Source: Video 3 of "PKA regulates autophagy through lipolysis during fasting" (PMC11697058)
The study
The authors fast Caenorhabditis elegans for short (4 h) or long (8 h) periods and study how lipid use, the kinases PKA and AMPK, and autophagy relate to each other. They also measure movement, feeding and lifespan.

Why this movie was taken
It appears to belong to the bending-rate set (Supplemental Videos 1-5), in which worms are suspended in M9 buffer and their body bends are analysed. Treatments in this part of the study include berberine (an AMPK activator) and FCCP (a mitochondrial uncoupler). One dark worm is seen on a pale background, in a single narrow upright panel between black side bars. There is no fluorescent marker. The first frame is labelled "DR"; the paper does not define this, but it may mean dietary restriction, that is, a fasted worm without added drug. Strain and exact treatment are not stated for this file. The wavy line pattern in the background looks like an artefact of filming a screen. No clock or scale bar is visible, and the playback speed is not stated.

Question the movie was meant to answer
How does this worm bend its body, and how often, for comparison with worms given other treatments?

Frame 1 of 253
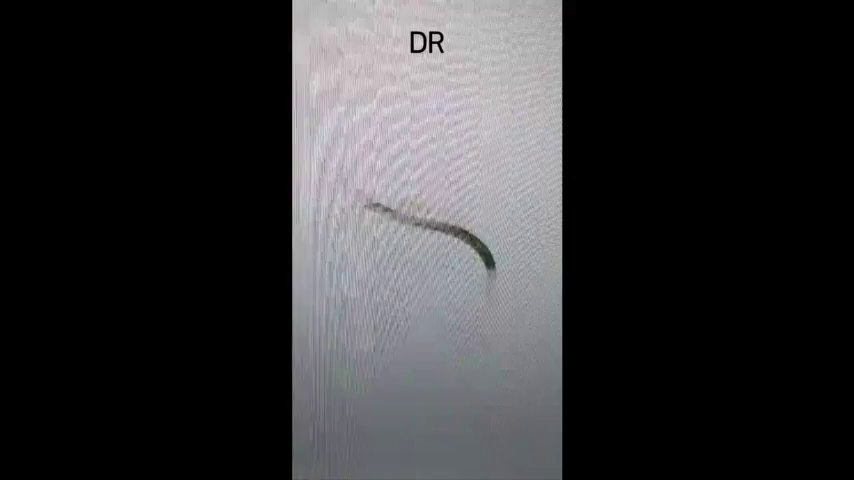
This is a single *C. elegans* suspended in M9 buffer, where worms normally swim by thrashing: the body throws alternating dorsal and ventral bends, usually one to two full cycles per second in healthy young adults. Body-wall muscle in four longitudinal strips does the bending. Cholinergic motor neurons contract one side while GABAergic neurons relax the opposite side, and stretch feedback helps carry each bend along the body. Muscle pays for this with ATP, so bending rate is an indirect readout of energy supply as well as of neural drive. A fasted worm must draw on stored fat, much of it in the intestine; PKA and AMPK help control its release, and autophagy recycles cell contents. If "DR" means fasting without drug, this worm probably belongs beside the set's worms labelled Control, FCCP, "Hyper" and "Hyper" with atg-5 RNAi.

At this moment the body holds one strong bend in its darker half and runs nearly straight, with a slight counter-curve, toward the tapered end. That shape fits muscle shortened on the inner side of the bend, though one frame cannot separate an active stroke from a held posture. The dark material is probably gut contents and granules. It runs almost to one end, while the other end is pale for a long stretch. One posture cannot say which end is the head.

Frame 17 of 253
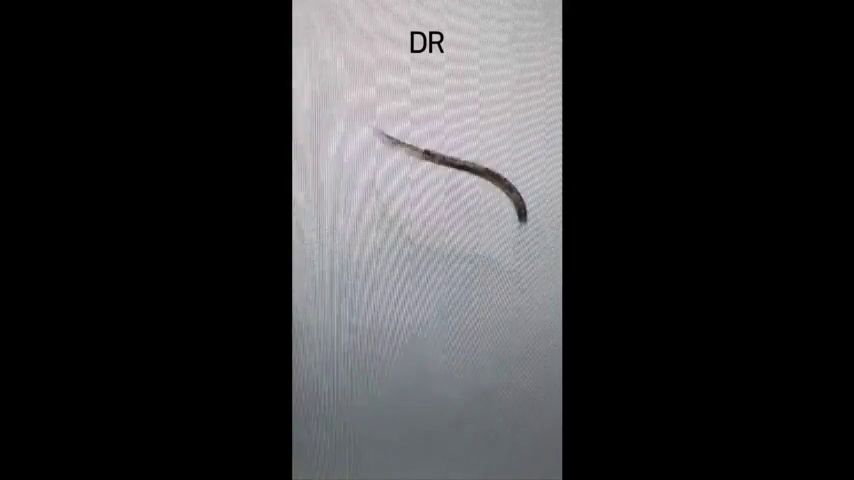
The worm is swimming actively, and the starting bend was part of a stroke rather than a held posture. The first bend deepens into a C across the mid-body, then the blunt, dark end unbends and swings to the opposite side while the earlier bend lingers in the tapered half. A C of the opposite sense follows and shifts toward the tapered tip, and by now the blunt end has curled back to nearly its starting shape. That is about one full cycle in 15 or 16 frames, probably lengthened by held frames, and real frequency is unknown without the playback speed.

Each bend thus travels from blunt to tapered end, probably as dorsal and ventral muscle contract alternately, with segments behind following the bend ahead. In forward swimming, waves run head to tail, so the blunt end is probably the head and the pale tapered tip the tail; backward swimming would reverse this. Full-length alternation argues against paralysis or severe energy failure at this stage.

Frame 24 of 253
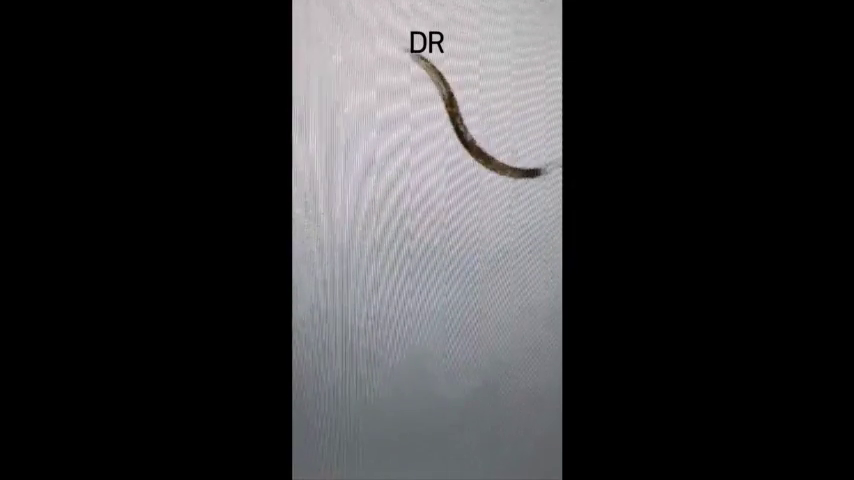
The worm finishes another half-stroke, moving its bend along the body while starting the opposite one behind it. The dark end first deepens its curl into a broad C, then straightens as that bend shifts toward the pale, tapered end. The dark half next bends the opposite way, leaving an S. This fits body-wall muscle shortening on one side while the other relaxes, with neighbouring segments out of phase. The apparent holds in the C and S are repeated video frames, so they should not be read as muscle pauses.

A faint, thin clear tip extends past the dark end. It could be mistaken for the whip-like tail, but the study's control worm shows a similar clear, curved edge ahead of its dark gut, at the end where its bends begin. The tip is therefore probably the head with its clear pharynx, and these bends run head to tail, as in forward swimming. Neuromuscular alternation continues with no sign of fading.

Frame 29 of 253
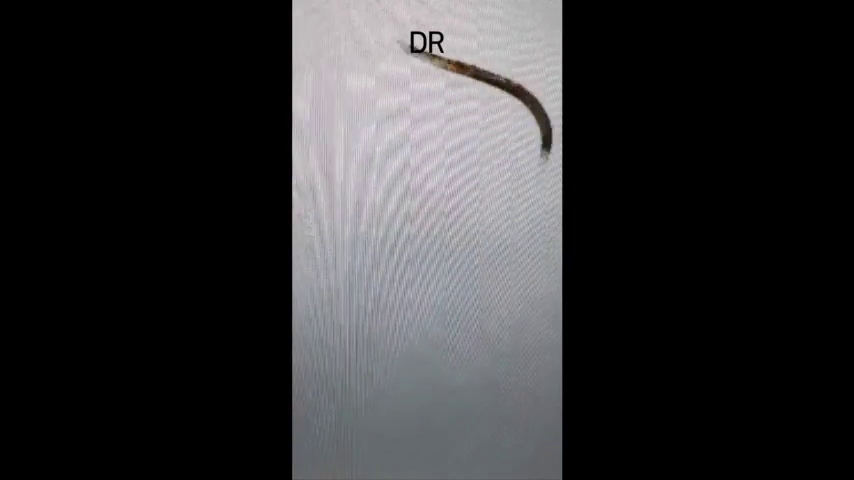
The worm completes roughly another half-cycle, reversing the bend in its dark half while the previous bend moves along the body. That bend first becomes a broad curve through the mid-body. The dark end then swings to the other side, forming an S as the older bend reaches the pale half. By now the new bend dominates the dark half and the pale half has nearly straightened. The active muscle side has probably switched at the dark end first, with the segments beyond it following later.

This again supports waves running from dark to pale end, with no sign of fading, though a few strokes cannot give a reliable rate. The dark end now shows a short, rather blunt clear tip, as expected of a pharynx ahead of the gut. That fits a head there and forward swimming. The brief mid-body lightening is probably compression, not moving gut contents.

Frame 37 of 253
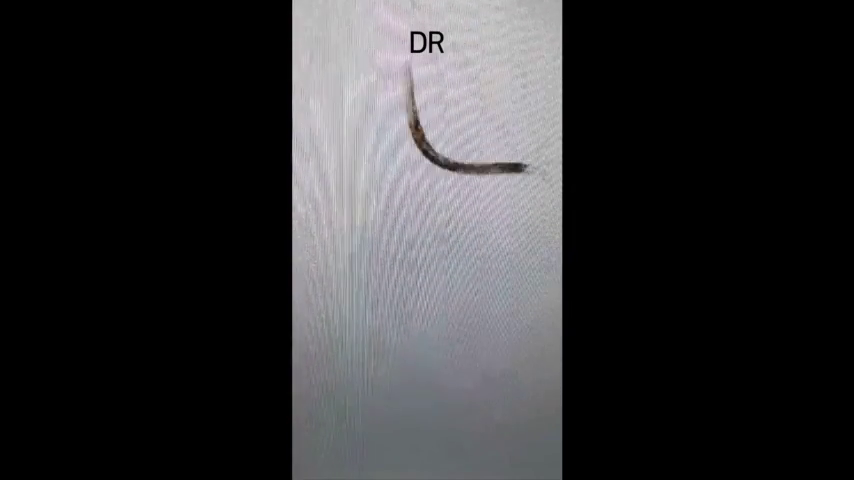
The worm completes another half-stroke and carries the new bend well along its body, so the swimming rhythm continues. The existing bend first shifts from the dark end into the mid-body while that end straightens. The worm then passes through a shallow S as the dark end turns the opposite way, and the reversed bend grows into a broad curve. By now that curve sits between the mid-body and the pale half, and the dark end is straight again. Muscle on the newly concave side probably shortens in sequence from the dark end, while opposing muscle relaxes behind the advancing wave.

Near-mirror postures recur about 6 frames apart, which gives 11–12 frames per cycle, shorter than the first cycle, whose held frames probably stretched it. Bends on both sides are similarly deep, arguing against one-sided weakness. The pale end now tapers to a long, fine point, favouring tail there and forward swimming, though without a visible pharynx this remains tentative. The doubled body mid-stroke is a blend of two postures.

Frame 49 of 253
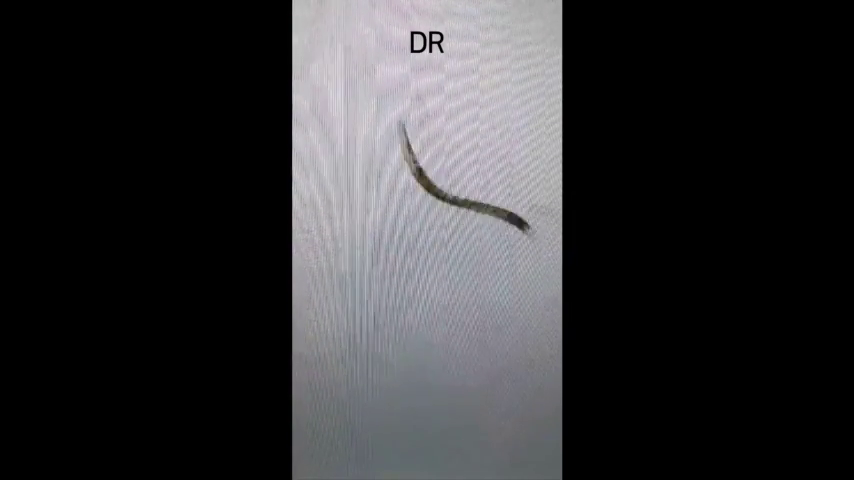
The worm completes slightly more than one swimming cycle, bending to both sides and returning to a posture just past its starting one. The dark end first swings across into a strong C, then reverses again while the older bend passes into the pale half as an S. The second C then moves toward the mid-body, and the dark end is now turning for the next stroke. Motor neurons are probably still switching the active muscle side at the dark end, with later segments following.

This cycle took about 11–12 frames, which fits the half-strokes just before it. Fading body parts are blended video frames.

The worm also shifts toward its dark end, as expected if waves travelling toward the pale end push fluid backward, but it moves further sideways, so drift contributes. Because reversals are typically brief, sustained waves in this direction favour forward swimming with the head at the dark end, still tentatively.

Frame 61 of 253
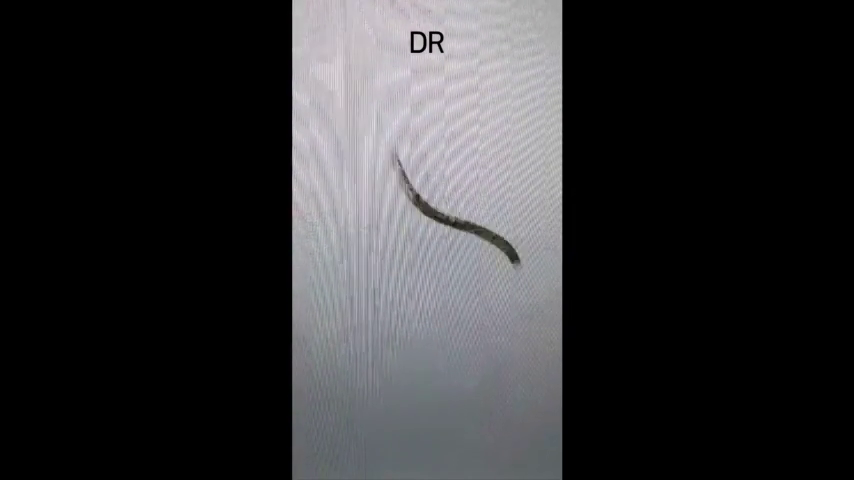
The worm completes another full swimming cycle, so its motor rhythm is holding. The dark end tightens into a C, then straightens and swings the opposite way as that bend moves into the pale half, making an S. The reversed bend follows toward the pale half, and the dark end is already turning back, slightly past its starting posture. Dorsal and ventral muscle probably still switch first at the dark end, with stretch feedback helping to recruit later segments.

The cycle again takes about 11–12 frames. Bends remain deep on both sides, with no sign of failing muscle energy supply.

The body has moved about as far sideways as toward the dark end, so drift weakens travel as evidence for forward swimming. The direction of the waves and the pale end's fine, clear point mid-stroke are better support for a tail at the pale end.

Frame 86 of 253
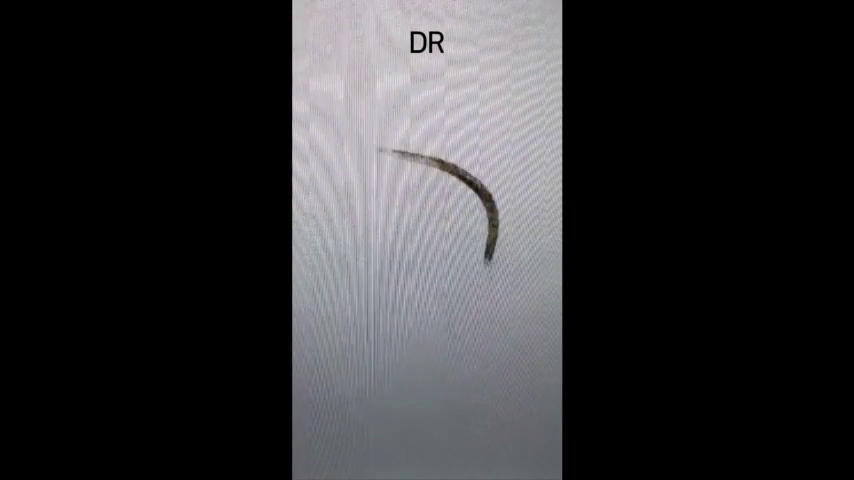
The worm completes about two more swimming cycles at a steady pace, so the motor circuit is still alternating dorsal and ventral muscle without visible slowing. Its S-shape returns slightly advanced after 12 frames, and a C seen early in the interval returns in similar form near its end, after a strong opposite C and two further S-shapes. Followed as the reversal of bending at one place on the body, each cycle takes 11–12 frames, unchanged from before.

Bending still starts at the dark end and passes toward the pale end, probably as opposing muscles switch there first. Bends stay deep on both sides, so muscle ATP supply apparently meets demand here, though this cannot show whether stored fat provides it.

Over these cycles the body has not advanced toward its dark end and has shifted slightly the other way. Thrust in M9 is evidently small beside drift, so travel says little about orientation; wave direction and the pale end's fine point still favour a head at the dark end.

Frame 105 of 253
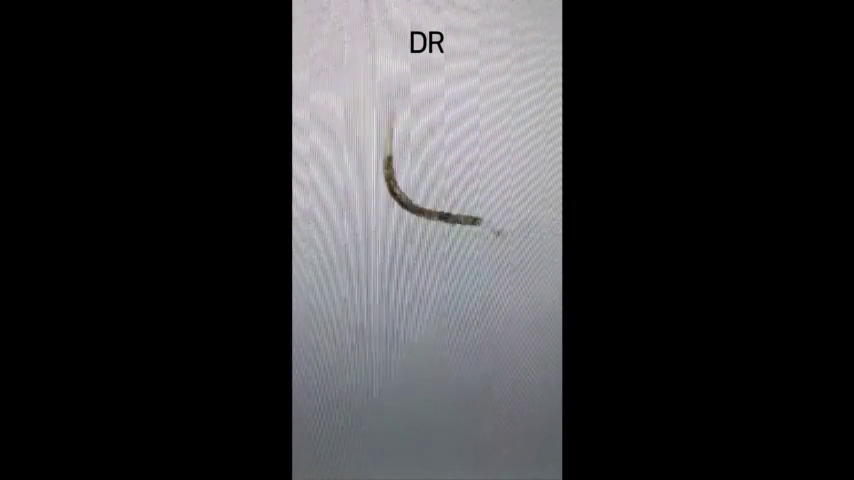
The worm completes a little over one and a half more swimming cycles, so its motor circuit keeps alternating dorsal and ventral muscle at the established rhythm. The bend in the dark half passes into the pale half as the dark end swings across, making an S. The opposite C then forms and travels the same way, and this sequence repeats until that C again reaches the mid-body. Each cycle takes about 12 frames, so there is no clear change in pace, and bends remain deep on both sides. That regularity suggests muscle ATP supply still meets demand, with no progressive fatigue.

The pale end now shows a fairly long clear region meeting dark gut at a sharp boundary, which invites reading it as a pharynx. That region covers about a quarter of the body, however, whereas in other work the adult pharynx is about 130 of 900 µm (PMC4856095). A pale rear body behind the dark gut is therefore more likely. The body meanwhile shifts toward the pale end, against the expected thrust, so drift is carrying it. The gap near the dark tip is probably a video artefact.

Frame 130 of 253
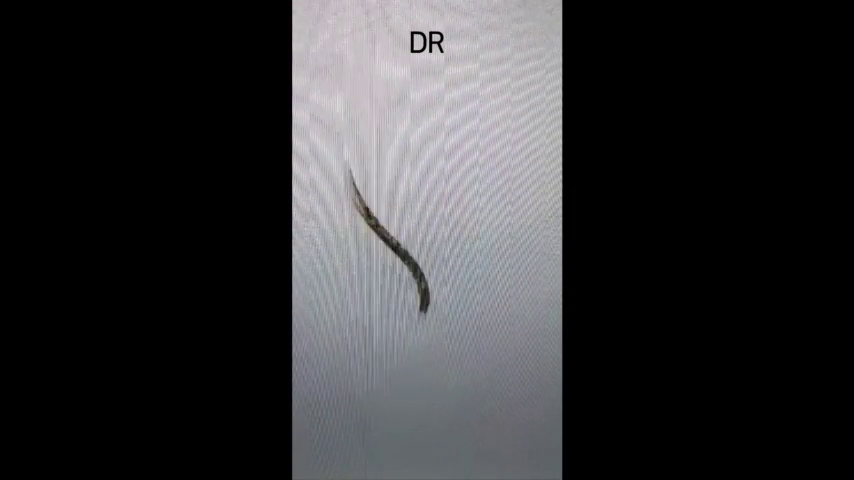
The worm completes a little over two more swimming cycles at an unchanged pace. The bend in the dark half moves into the pale half while the dark end straightens and reverses. Full Cs on alternating sides follow, and now the dark end curls for a new stroke while the previous bend lingers near the pale tip. Each cycle still takes 11–12 frames and both sides bend deeply, so motor neurons probably keep switching opposing muscle without fatigue or a visible energy shortfall.

Over these cycles the body shifts noticeably, mostly sideways and less toward the dark end. The second part is the thrust direction expected of waves moving toward the pale end, though drift clearly dominates. The pale end now narrows to a fine, darker point without the earlier sharp clear-to-dark boundary, which further weakens a pharynx reading there. The thin, clear extension of the dark end mid-stroke resembles the clear head of the study's control worm, so forward swimming with the head at the dark end remains the better reading.

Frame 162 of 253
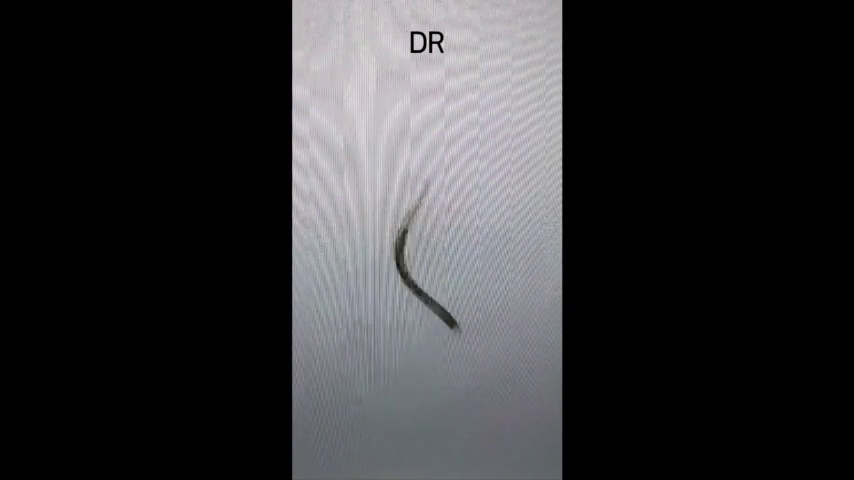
The worm completes about three more swimming cycles, with dorsal and ventral muscle still taking turns. Near-mirror shapes recur every 5–6 frames, and similar shapes about 11–12 frames apart, so this fits the established rhythm, with no sign of fatigue. Both Cs late in the interval are deep and involve much of the body, so muscle ATP supply apparently still meets demand.

Every bend still starts in the dark half. The dark end curls, the curve passes through the mid-body, and it reaches the pale half about 3–4 frames later, as the dark end is already turning the other way. The motor circuit therefore has not changed direction; it probably still switches muscle sides first at the dark end.

A sharp edge of dark gut beside the long clear region recurs, and the dark end carries a faint, thin clear tip. Neither outweighs the steady wave direction, which favours forward swimming with the head at the dark end. The body also moves toward that end overall.

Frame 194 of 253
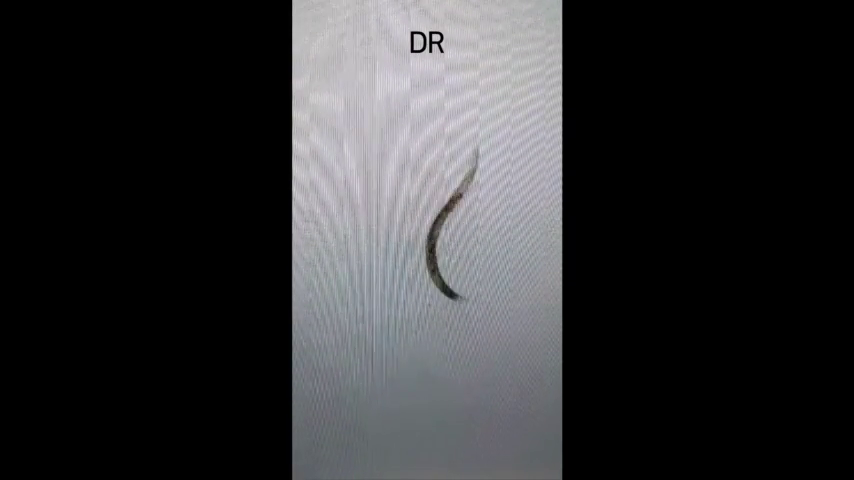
The worm completes a little under three more swimming cycles, alternating dorsal and ventral muscle contraction at its established rhythm. Near-mirror curves recur every 5–6 frames and like postures about every 11–12. A curve that looks shallow at some moments is broad again soon after, so this is a different phase of the stroke rather than weakening, and the faintest bodies are blends of two postures. Motor drive and muscle ATP supply still appear adequate, although the ATP itself is not measured.

Each bend again forms near the dark end, passes the mid-body and fades into the pale half, where the tip now counter-curves as the last part to follow. The wave direction has not changed, so motor neurons probably still switch sides first at the dark end.

The body nevertheless shifts sideways and toward its pale end, against the thrust these waves should give. Drift of the liquid is the simplest explanation, and forward swimming with the head at the dark end remains the better reading.

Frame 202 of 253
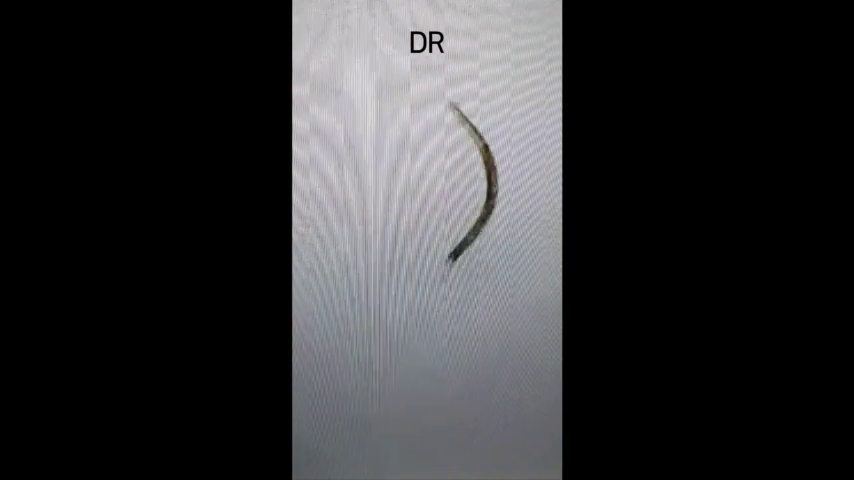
The worm makes a little more than half a swimming cycle, and the bend's travel is easy to follow. The bend in the dark half moves toward the pale half as the dark end straightens and turns the other way, making an S. The opposite bend then grows near the dark end and advances past mid-body. Opposing muscle therefore probably switches first at the dark end.

A thin, curved, clear tip trails from the dark end mid-stroke. It looks whip-like, but it is about a tenth of body length or slightly more, close to the pharynx's share in adults, and in the study's control worm the clear head also shows as a thin curved edge. With the waves starting here, it is probably the head, lagging as fluid resists the swing. The body shifts quickly toward its pale end, against the expected thrust, so drift or a moved field is probably carrying it. Rhythm and bend depth give no sign of fatigue.

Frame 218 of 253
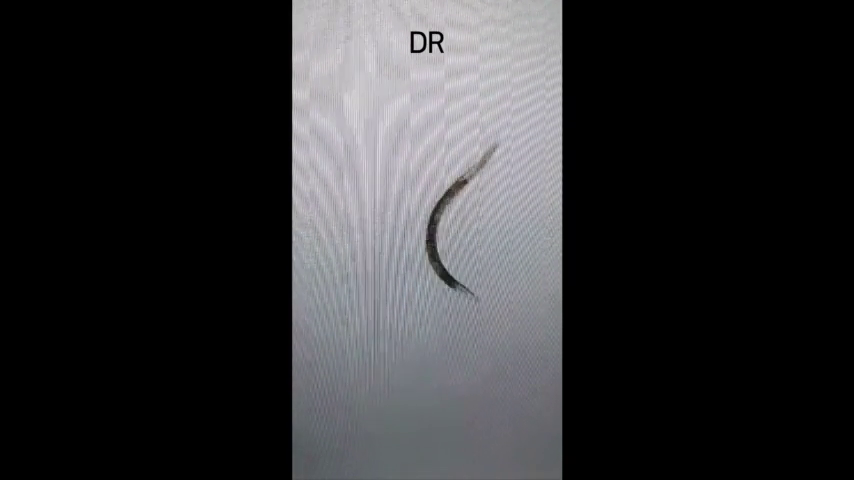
The worm completes almost one and a half swimming cycles, and its bends again travel from the dark end to the pale end. The initial C moves into the pale half as an opposite bend forms behind it. That second bend then follows the same path, and a third starts near the dark end and passes mid-body before the worm reverses again. Matching Cs recur about 12 frames apart and remain deep on both sides, so neuromuscular alternation shows no fatigue.

Over a cycle the body now shifts slightly toward its dark end, the thrust direction expected from these waves, so the previous opposite shift was probably drift. Bends are also deepest toward the dark end and shallower at the pale end, as in the study's control worm, whose waves start at its clear-tipped head. Together with the lack of any reversal so far, this favours sustained forward swimming. The thin clear tip ahead of the dark gut is then the head and the long pale region the rear of the body.

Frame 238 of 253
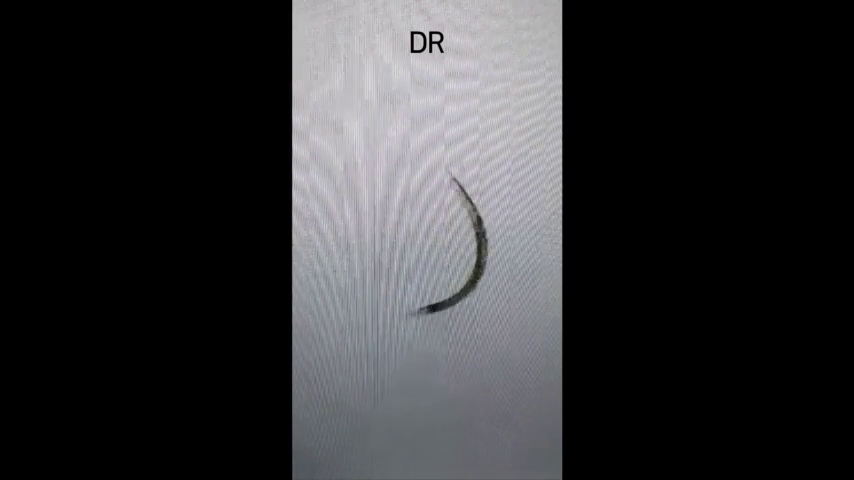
The worm completes about one and a half more swimming cycles, still alternating its dorsal and ventral muscle and sending each bend from the dark end to the pale end. The initial C passes into the pale half as the dark end straightens. An opposite bend then forms deep in the dark half and moves toward the pale end, and the same sequence starts again on the first side, through an S to the present broad C. Motor neurons probably still switch the active side first at the dark end.

Like postures recur about 13 frames apart, roughly one frame longer than before. This hints at slight slowing, but repeated frames limit precision, and bends stay as deep as ever on both sides, so there is no clear fatigue. In other work, fed worms showed the first signs of tiring only after about 60 minutes of swimming (PMC5385602).

Matching postures again lie closer to the dark end, as thrust from these waves predicts. That favours forward swimming with the head there, its thin clear tip being the pharynx region rather than a tail.

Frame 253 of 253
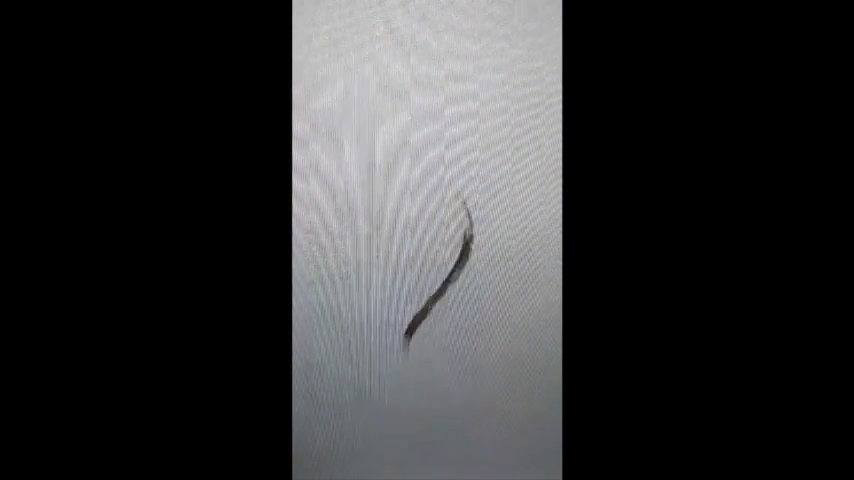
The worm completes one more full swimming cycle and starts the next, so dorsal and ventral muscle are still alternating when the movie ends. The opening C moves into the pale half as the dark end straightens and turns the other way. The opposite C then advances past mid-body, and another reversal at the dark end sends a third bend to the gut's edge near the pale region. Motor neurons probably still switch sides first at the dark end, with later segments following.

Like postures recur about 12–13 frames apart, which neither confirms nor excludes the slight slowing suggested earlier. Bends stay deep on both sides, so this worm shows no collapse of neuromuscular drive or muscle energy supply, though fuel source and true rate cannot be read here.

The body again shifts toward the dark end, as these waves predict. The head is therefore probably at the dark end, with its clear tip, and the worm swims forward to the last frame.

